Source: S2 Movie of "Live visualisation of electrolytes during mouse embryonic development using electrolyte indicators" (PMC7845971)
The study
The authors use cell-permeant fluorescent indicators to image sodium and potassium in living preimplantation mouse embryos (morula, blastocyst and hatching stages), with and without ouabain, an inhibitor of Na+/K+ ATPase. Embryos came from B6D2F1 oocytes fertilised in vitro with ICR sperm, vitrified at the 2-cell stage, thawed and cultured.

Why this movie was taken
It follows an embryo after addition of the potassium indicator ION Potassium Green-2 AM (shown in red), on a confocal microscope. The AM ester enters cells and is cut by esterases to release the dye, which fluoresces more when it binds K+; signal can therefore also depend on how much dye has been loaded and processed. Left: fluorescence over transmitted light; right: the same fluorescence alone. Images were taken every 30 s from 4 to 40 min after adding the indicator; the movie was edited from these. No clock or scale bar is visible in the supplied frames. The caption does not give the embryo's stage or mention ouabain.

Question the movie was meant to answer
How does the indicator signal behave over time after the dye is added, and where in the embryo is it found?

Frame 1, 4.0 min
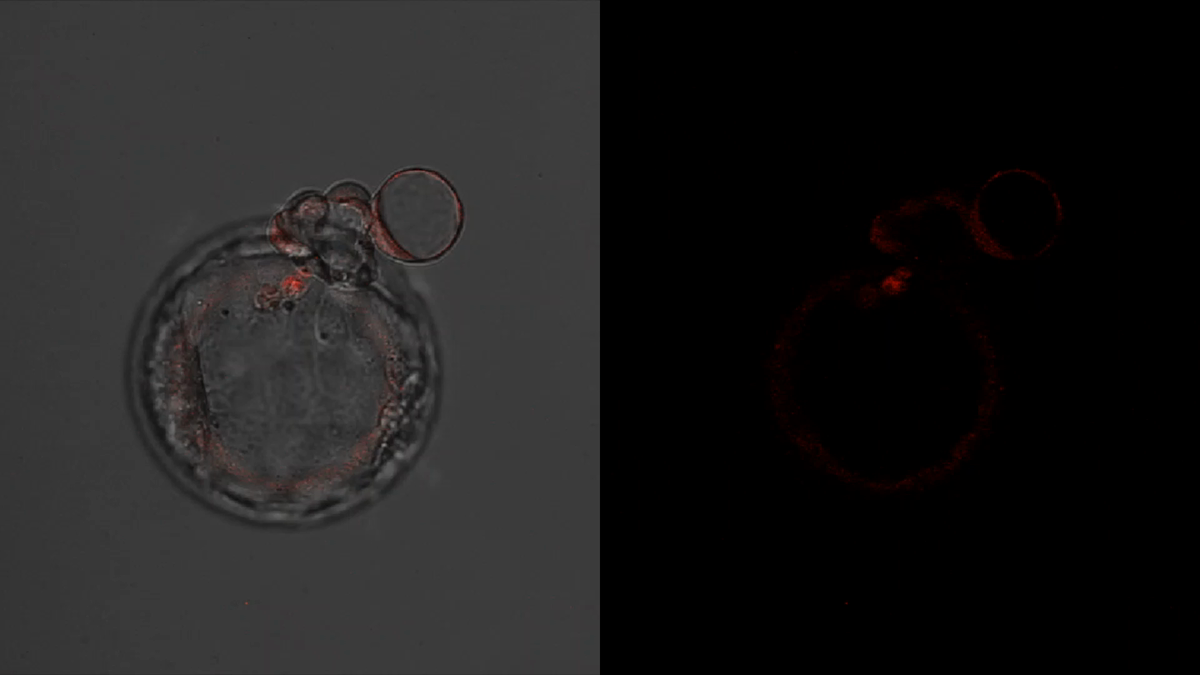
This is a blastocyst that has begun to hatch: trophectoderm lines a large fluid-filled blastocoel inside the zona pellucida, and a cluster of cells has squeezed out through one opening, including one swollen around a clear, rounded space. In mouse blastocysts generally, trophectoderm Na+/K+ ATPase exports three Na+ for two K+ imported; the Na+ gradient draws water into the cavity while tight junctions hold it there, and cytoplasm stays K+-rich. The resulting pressure helps stretch the zona and promote hatching.

The experiment asks where cells accumulate K+ indicator signal as the AM ester enters and esterases free the dye. Four minutes after addition, loading is probably just beginning: the trophectoderm gives a faint, grainy ring, and the blastocoel is dark, as expected if dye is released and trapped within cells. The extruded cells are somewhat brighter, perhaps because they meet the dye without zona around them. The vesicle's signal lies in its rim, thickest on the side facing the cluster, so its interior is probably fluid. A small clump just inside the opening is brightest; it could be inner cells or damaged, fragmented cells that load differently. Brightness cannot yet be read as K+ concentration.

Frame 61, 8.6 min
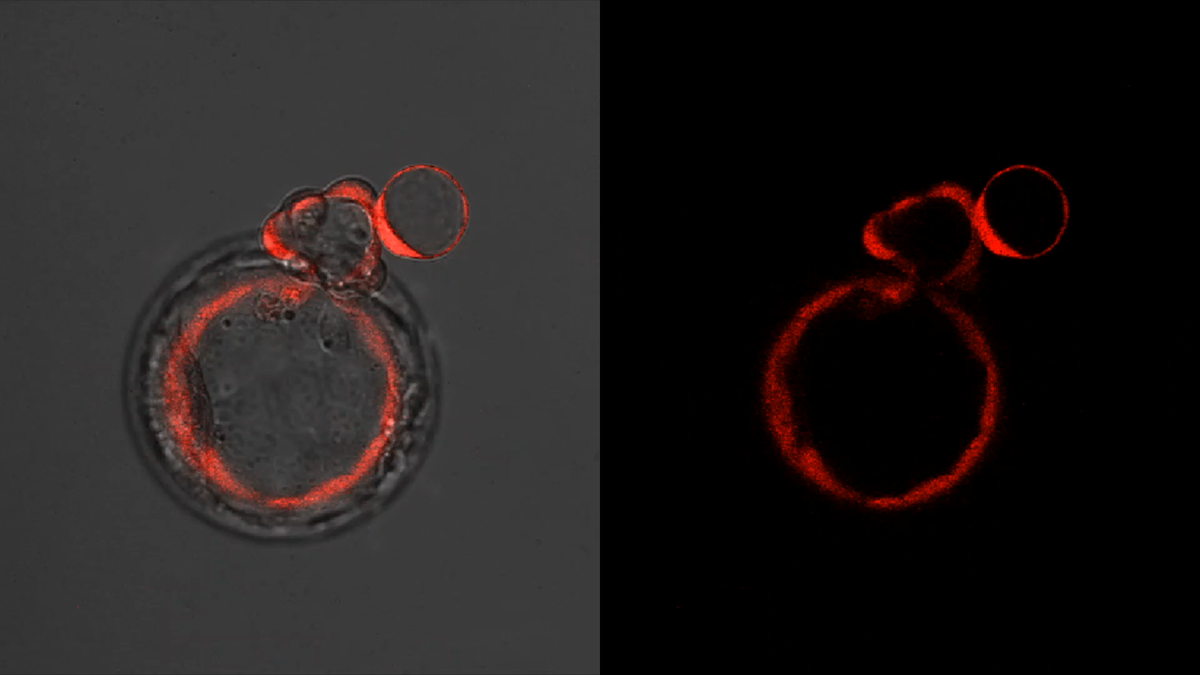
The trophectoderm is accumulating working indicator: its faint ring has brightened steadily, about eightfold and without bursts or a travelling wave, into a continuous band. Such a large rise over about five minutes most likely reflects AM ester entry and esterase cleavage, since healthy cytoplasm is normally already K+-rich and could not gain K+ on this scale. The blastocoel stays dark. Either little released dye is there or its K+ is too low to light the dye; the image cannot say which, so it does not show the epithelium acting as a dye barrier.

The extruded cells keep their lead, consistent with easier dye access outside the zona. What I called a cluster now looks more like a herniated pouch, its labelled wall curving around a dark space and narrowing at the opening. The vesicle's interior also stays dark beside a bright cytoplasmic crescent, supporting a fluid-filled space. The inner clump, brightest at first, gains only about half again and is overtaken by the extruded cells, though it still outshines the trophectoderm; damaged cells that retain dye poorly or autofluorescent debris could explain this, as could a small focus shift.

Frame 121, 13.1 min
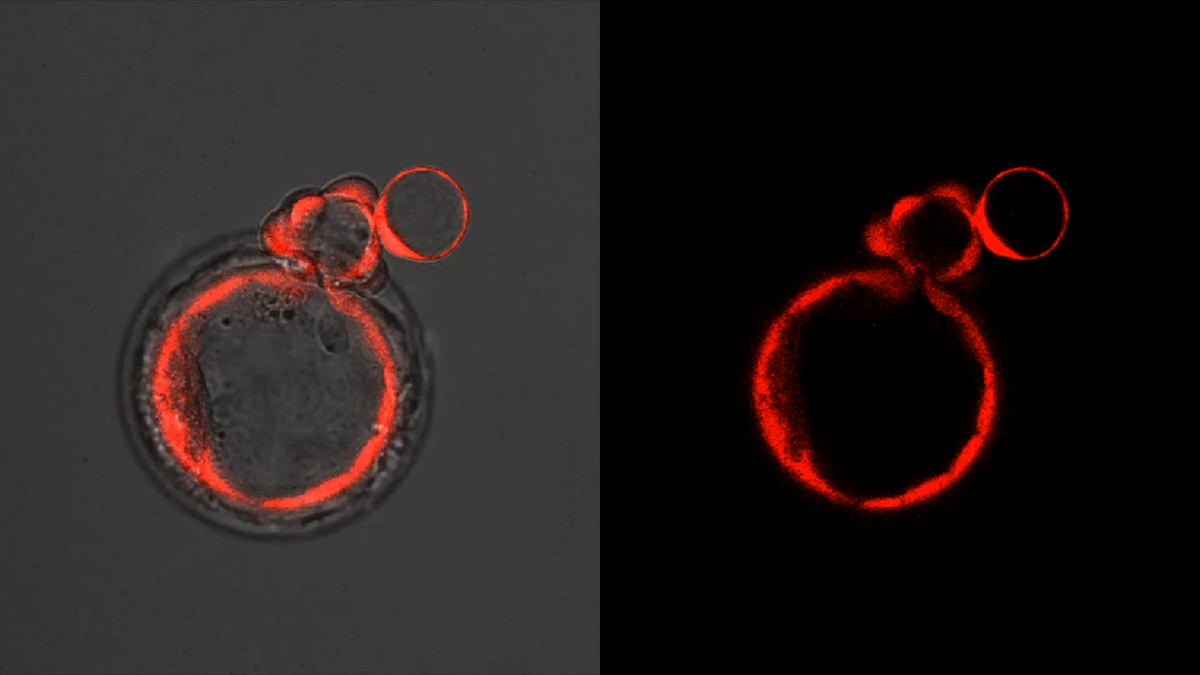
The trophectoderm is still building up working indicator, and its ring has nearly caught up with the extruded cells, several of which now look close to display saturation. This convergence is hard to read as kinetics: the brightest extruded cells cannot rise much further on the display, and one outer lobe has already begun to dim. Slower dye delivery within the zona remains plausible, and the gradual rise still favours loading and esterase cleavage.

A new layer is emerging on one flank: dimmer, grainy signal extends inward from the bright outer wall to a smooth inner boundary. This is probably the inner cell mass, because transmitted light has shown a thick, dense cell mass with the same inner face there since the start. Within one plane it is much dimmer than the trophectoderm beside it, perhaps because dye must first cross or pass the outer cells. It is a better candidate for inner cells than the clump by the opening, which has fallen behind the ring and is more likely debris or damaged cells.

The pouch's wall is now labelled down to the neck, where it meets the trophectoderm, strengthening the herniation reading. The blastocoel and vesicle interior stay dark, and the vesicle keeps its size.

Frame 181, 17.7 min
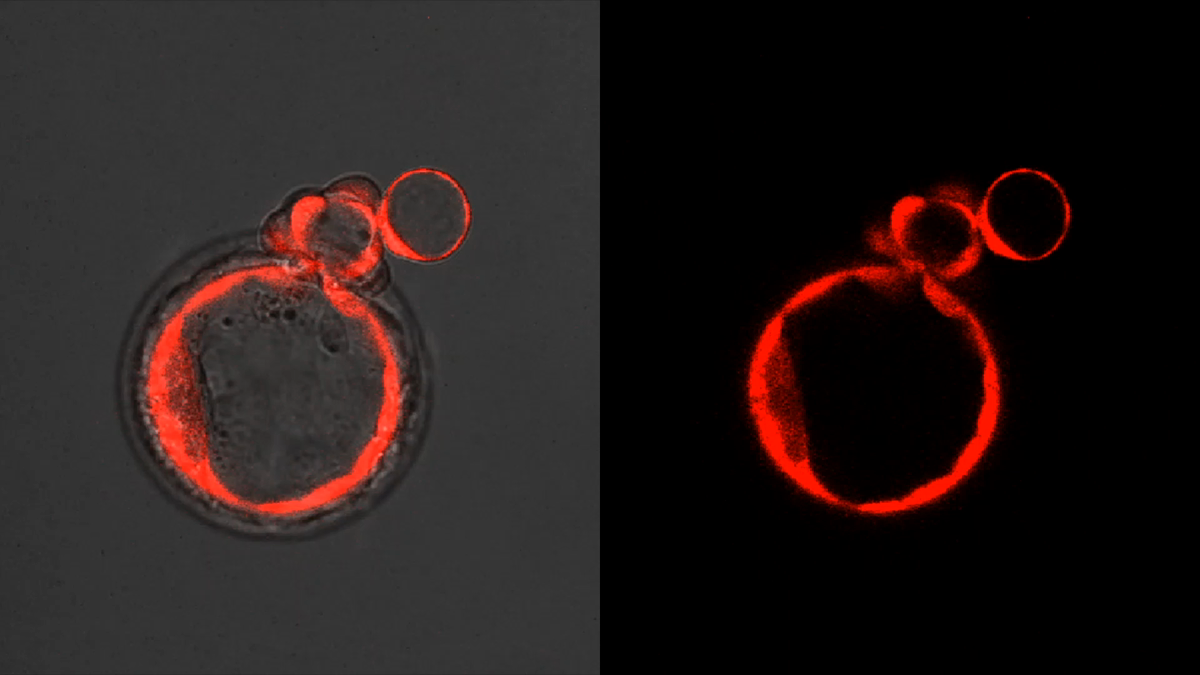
The inner cell mass is now resolving as a separate tissue: the flank layer has become a lens of dimmer signal with a nearly straight face toward the blastocoel, tucked against the bright trophectoderm, which tapers around both ends. That shape supports the earlier identification over an obliquely cut wall. Its slow rise, still well behind the outer epithelium, fits dye reaching it late, perhaps because trophectoderm cells cleave and trap much of it first; lower K+ or esterase activity cannot be excluded.

The trophectoderm is now at display saturation almost all round, so further increases there will be hard to judge. Its labelled ring is about 4% wider within an unchanged zona, which could mean modest blastocoel expansion, brighter edges crossing the display threshold, or an optical plane sliding toward the embryo's widest level.

The extruded cells no longer share one trend: one on the pouch wall brightens while two outer lobes fade. A small focus shift or movement is likelier than selective K+ loss. The blastocoel and vesicle interior remain dark, and the pouch makes no visible advance.

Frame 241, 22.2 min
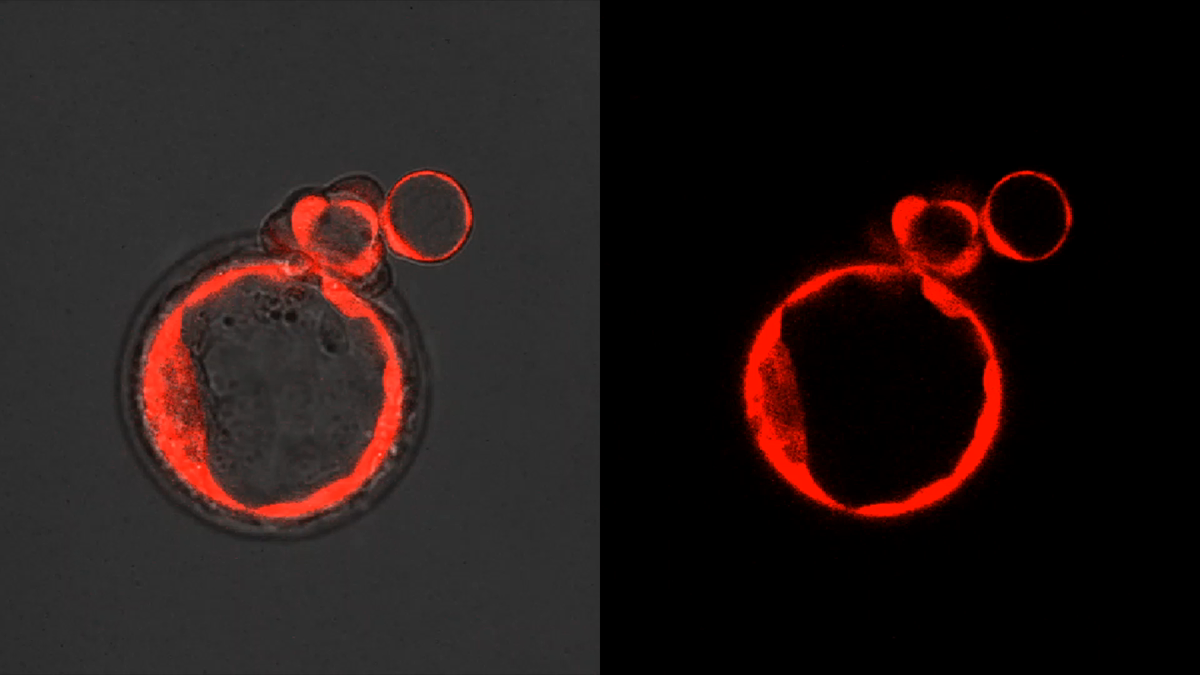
The inner cell mass is now the main tissue still visibly gaining working indicator. Its lens brightens gradually from the trophectoderm side toward the cavity and becomes patchier, perhaps because individual cells or their nuclei differ in dye content. It remains dimmer than the outer epithelium, which fits delayed dye delivery, though lower K+ or esterase activity remains possible. A thick trophectoderm cell beside the opening also fills in, so loading is probably not finished in every outer cell.

The trophectoderm ring edges outward by about 3% while the zona's outline stays put. At the same time the extruded vesicle's labelled rim shrinks by 2–3% inside an unchanged transmitted outline. Opposite changes in neighbouring spheres are what a plane moving toward the embryo's widest level and away from the vesicle's would give, so this is weak evidence for blastocoel expansion.

The two outer lobes of the extruded cells keep fading although transmitted light still shows them in place, so they have not detached. The same focus drift probably explains this; dye leakage or bleaching is also possible. The blastocoel and vesicle stay dark inside, and hatching does not visibly advance.

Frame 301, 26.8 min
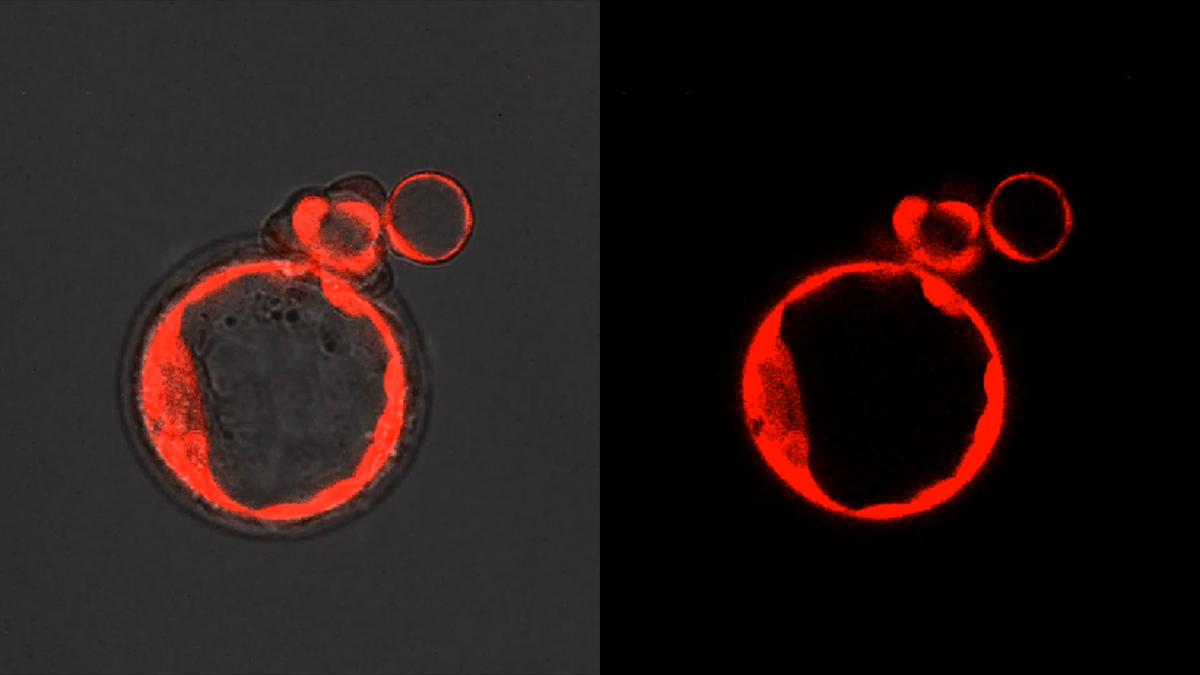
The inner cell mass continues to load slowly and looks closer to the trophectoderm, although the true gap is hidden because the trophectoderm is saturated; signal still falls off toward the cavity face. Dimmer patches persist in place, so they probably reflect real differences between cells or compartments rather than noise. One small dark spot, first seen as a notch at the embryo's outer edge, becomes enclosed as the bright edge extends past it. It seems small for a nucleus, so a vacuole, lipid-rich inclusion or gap between cells that holds little dye is a reasonable guess.

The vesicle behaves oppositely: its labelled rim dims slightly, broadens and draws inward by about 3%, and its cytoplasmic crescent thins, yet its transmitted outline does not change. That argues against rupture or collapse and fits an optical plane leaving the vesicle's widest level, where its wall is cut more obliquely. Dye leakage or bleaching could add to the dimming, and K+ loss cannot be separated from these.

The labelled trophectoderm ring widens by another 2% within an unchanged zona, again the opposite of the vesicle and better explained by that drift than by expansion. The blastocoel remains dark, and hatching makes no visible progress.

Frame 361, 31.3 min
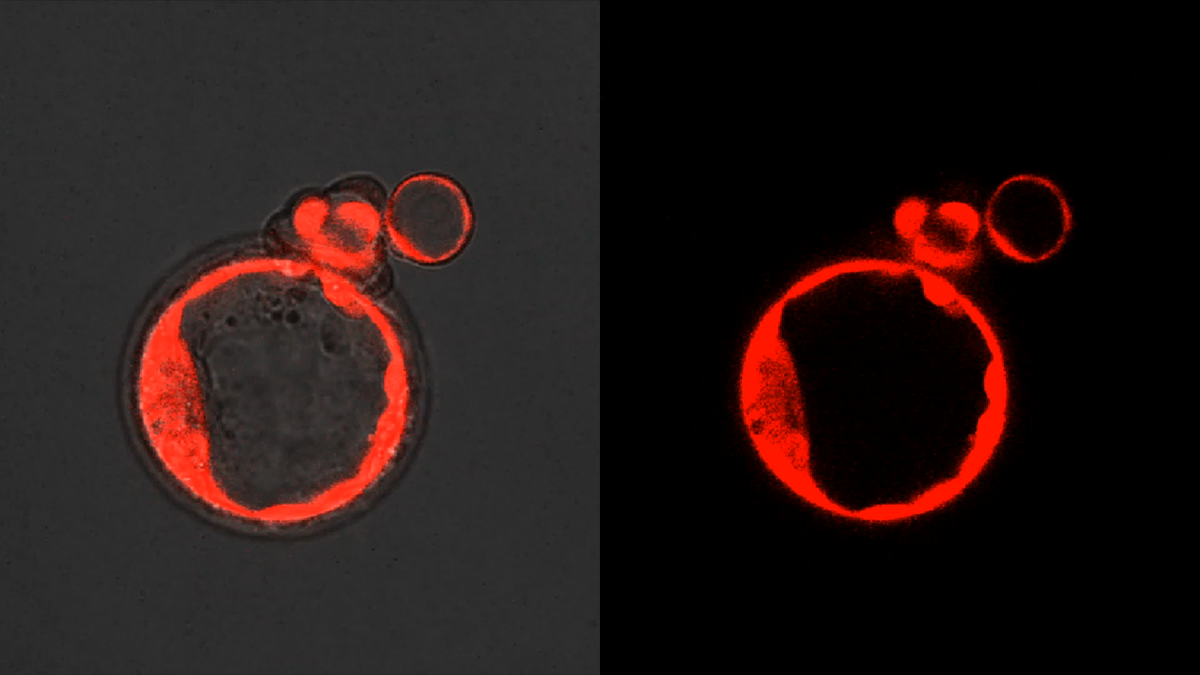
The inner cell mass keeps gaining working indicator: the dim zone along its cavity face shrinks gradually, and its brighter parts are now hard to tell from the trophectoderm. The small dark spot near its outer edge stays in place, slowly losing contrast, which fits either an inclusion or gap that holds little dye or a compartment that fills late.

The labelled trophectoderm edges outward again by about 2%, its inner boundary by less, and on the flank opposite the inner cell mass a cell bulges further into the cavity. The vesicle's labelled rim meanwhile narrows by another 2%, so a plane still moving toward the embryo's widest level and away from the vesicle's is likelier than blastocoel expansion; spread of saturated signal past the display threshold may add a little.

The pouch's labelled wall separates into two rounded lobes, and its dark space partly fills with dim signal. Because its transmitted outline holds, the optical plane is probably grazing the wall rather than the pouch collapsing. The vesicle's transmitted outline also holds as its rim fades, and hatching does not visibly advance.

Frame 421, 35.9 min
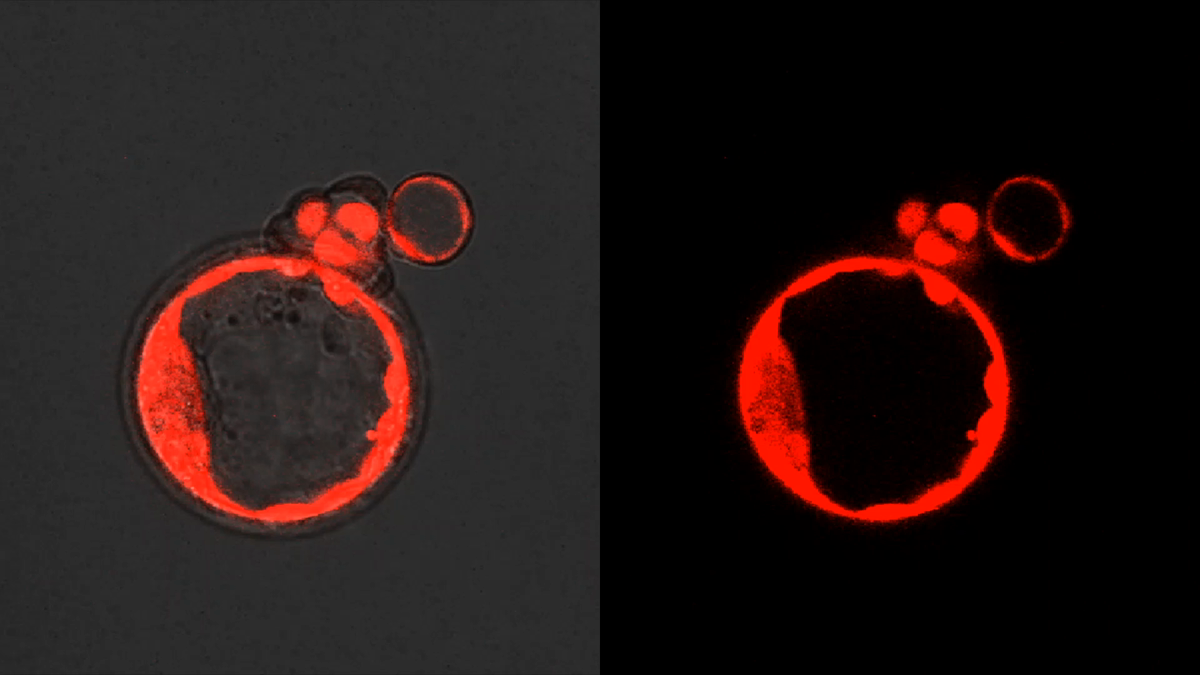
The trophectoderm opposite the inner cell mass now carries a small, round, dye-filled protrusion into the blastocoel. A faint bump there brightens by about 33.6 min, then stands out further on a narrow neck. This could be a membrane bleb, formed where cortical actin lets go of the membrane, or a cell fragment, but the slow focus drift seen elsewhere could equally bring an existing process into view. The blastocoel stays dark and does not collapse, so there is no sign of a large breach in the epithelium.

The pouch's dark space gives way to a third rounded lobe, separated from the other two by dark clefts, while one neighbour fades and the transmitted outline holds. The extruded tissue is therefore made of rounded cells, but one plane cannot tell a solid cluster from a small pouch whose wall of such cells is now being grazed.

The inner cell mass gains a little more signal, though a dim patch persists toward the cavity. Its small dark spot keeps losing contrast yet remains visible at a little over half the brightness of its surroundings, so it is filling slowly or leaving the plane. The vesicle's labelled rim narrows by about 3% more inside an unchanged transmitted outline, and hatching does not advance.

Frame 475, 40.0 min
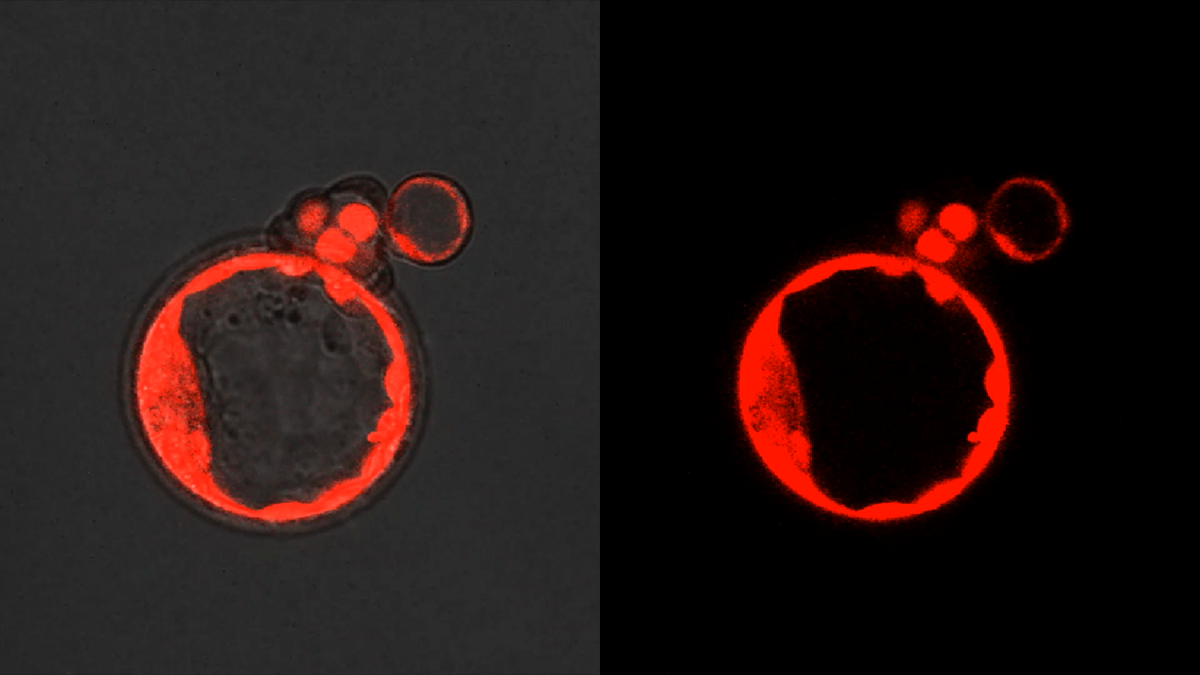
The inner cell mass ends the recording gaining only slightly, keeping a mottled dim zone in its middle and toward the cavity. That part of the embryo is near a plateau; the trophectoderm is saturated throughout, so whether it is still loading cannot be seen. Dye delivery to the inner cells may still be incomplete, and differences in esterase activity or K+ could contribute.

Among the extruded cells, one lobe fades steadily while two bright neighbours become slightly smaller, rounder profiles with a clear boundary between them. This supports separate rounded cells or fragments; with the transmitted outline unchanged, focus drift explains the shrinking profiles better than real shrinkage. The vesicle's rim dims and narrows a little further without collapse, as the same drift would produce.

The trophectoderm's small protrusion stays attached for the whole interval. In other cells, blebs typically retract within one to two minutes [PMC4632591], so a stable process or adherent fragment now seems likelier than an active bleb. The blastocoel stays dark and hatching does not advance. Overall, the movie maps cellular dye accumulation, outer cells before inner ones, rather than demonstrating a change in K+.

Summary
In mouse blastocysts generally, trophectoderm Na+/K+ ATPase keeps cytoplasm K+-rich and helps draw water into the blastocoel, while tight junctions retain the fluid. This movie mainly shows cells accumulating functional K+ indicator against that background. The embryo is already partly hatched, with cells outside the zona.

At 4.0 min, trophectoderm is faint and extruded cells slightly brighter. By 13.1 min, trophectoderm has nearly caught up with extruded cells close to the display ceiling, and the probable inner cell mass begins to appear where transmitted light already showed a dense cell mass. It becomes a distinct lens by 17.7 min, fills gradually through 31.3 min, and remains mottled at 40.0 min beside saturated trophectoderm. The blastocoel stays dark.

Extruded cells diverge: outer lobes fade, while others resolve into rounded profiles by 35.9–40.0 min. The vesicle's labelled rim dims late, broadens and narrows in diameter by about 13% after 8.9 min, but its transmitted outline hardly changes and its interior stays dark, so the optical plane has probably drifted off its widest level. A small trophectoderm protrusion stands out by 35.9 min and persists. Hatching does not visibly advance.

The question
The movie partly answers the question. It clearly shows signal rising gradually in trophectoderm, more than tenfold between 4.0 and 13.1 min, then in the inner cell mass, especially from 13.1 to 31.3 min. By 40.0 min, both are strongly labelled, while the blastocoel and vesicle interior remain dark.

It cannot establish when loading ends, because trophectoderm reaches display saturation by about 16 min and later gains would be hidden. Nor does it separate K+ from dye entry, cleavage or retention. The dark blastocoel may lack released dye or have low K+. In the paper's companion movie of another blastocyst, the sodium indicator CoroNa Green lights the cavity more than the cells by its end, so some indicators can report from a cavity; a different dye in a different embryo does not show that this one could. Fading among extruded cells probably reflects focus drift, with leakage or bleaching possible.

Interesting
1. The inner cell mass stays dimmer than trophectoderm in the same plane and remains patchy (13.1–40.0 min). Outer cells may intercept dye, or cell types may differ in esterase activity or K+. I am confident it is dimmer, less so of its exact timing because focus shifts, and not of the cause. Test isolated inner cell masses, a K+-insensitive AM dye, and K+ calibration with ionophores.

2. The extruded vesicle holds a dark interior within a labelled rim. It may be a trophectoderm cell pumping fluid into an internal space, or a swollen, damaged cell. A fluid space is likely; pumping is a guess. Test with z-stacks, membrane and viability dyes, Na+/K+ ATPase staining, and ouabain.

3. The labelled embryo outline widens by roughly 20% over the movie within a nearly constant zona. Widening starts before the trophectoderm saturates, and the trophectoderm's inner face also moves outward, so threshold spread is only part of it. The vesicle's section narrows meanwhile, which points to an optical plane drifting toward the embryo's equator; modest expansion remains possible. Confidence in expansion is low. Time-lapse z-stacks with a membrane marker and unsaturated exposure would measure cavity volume.

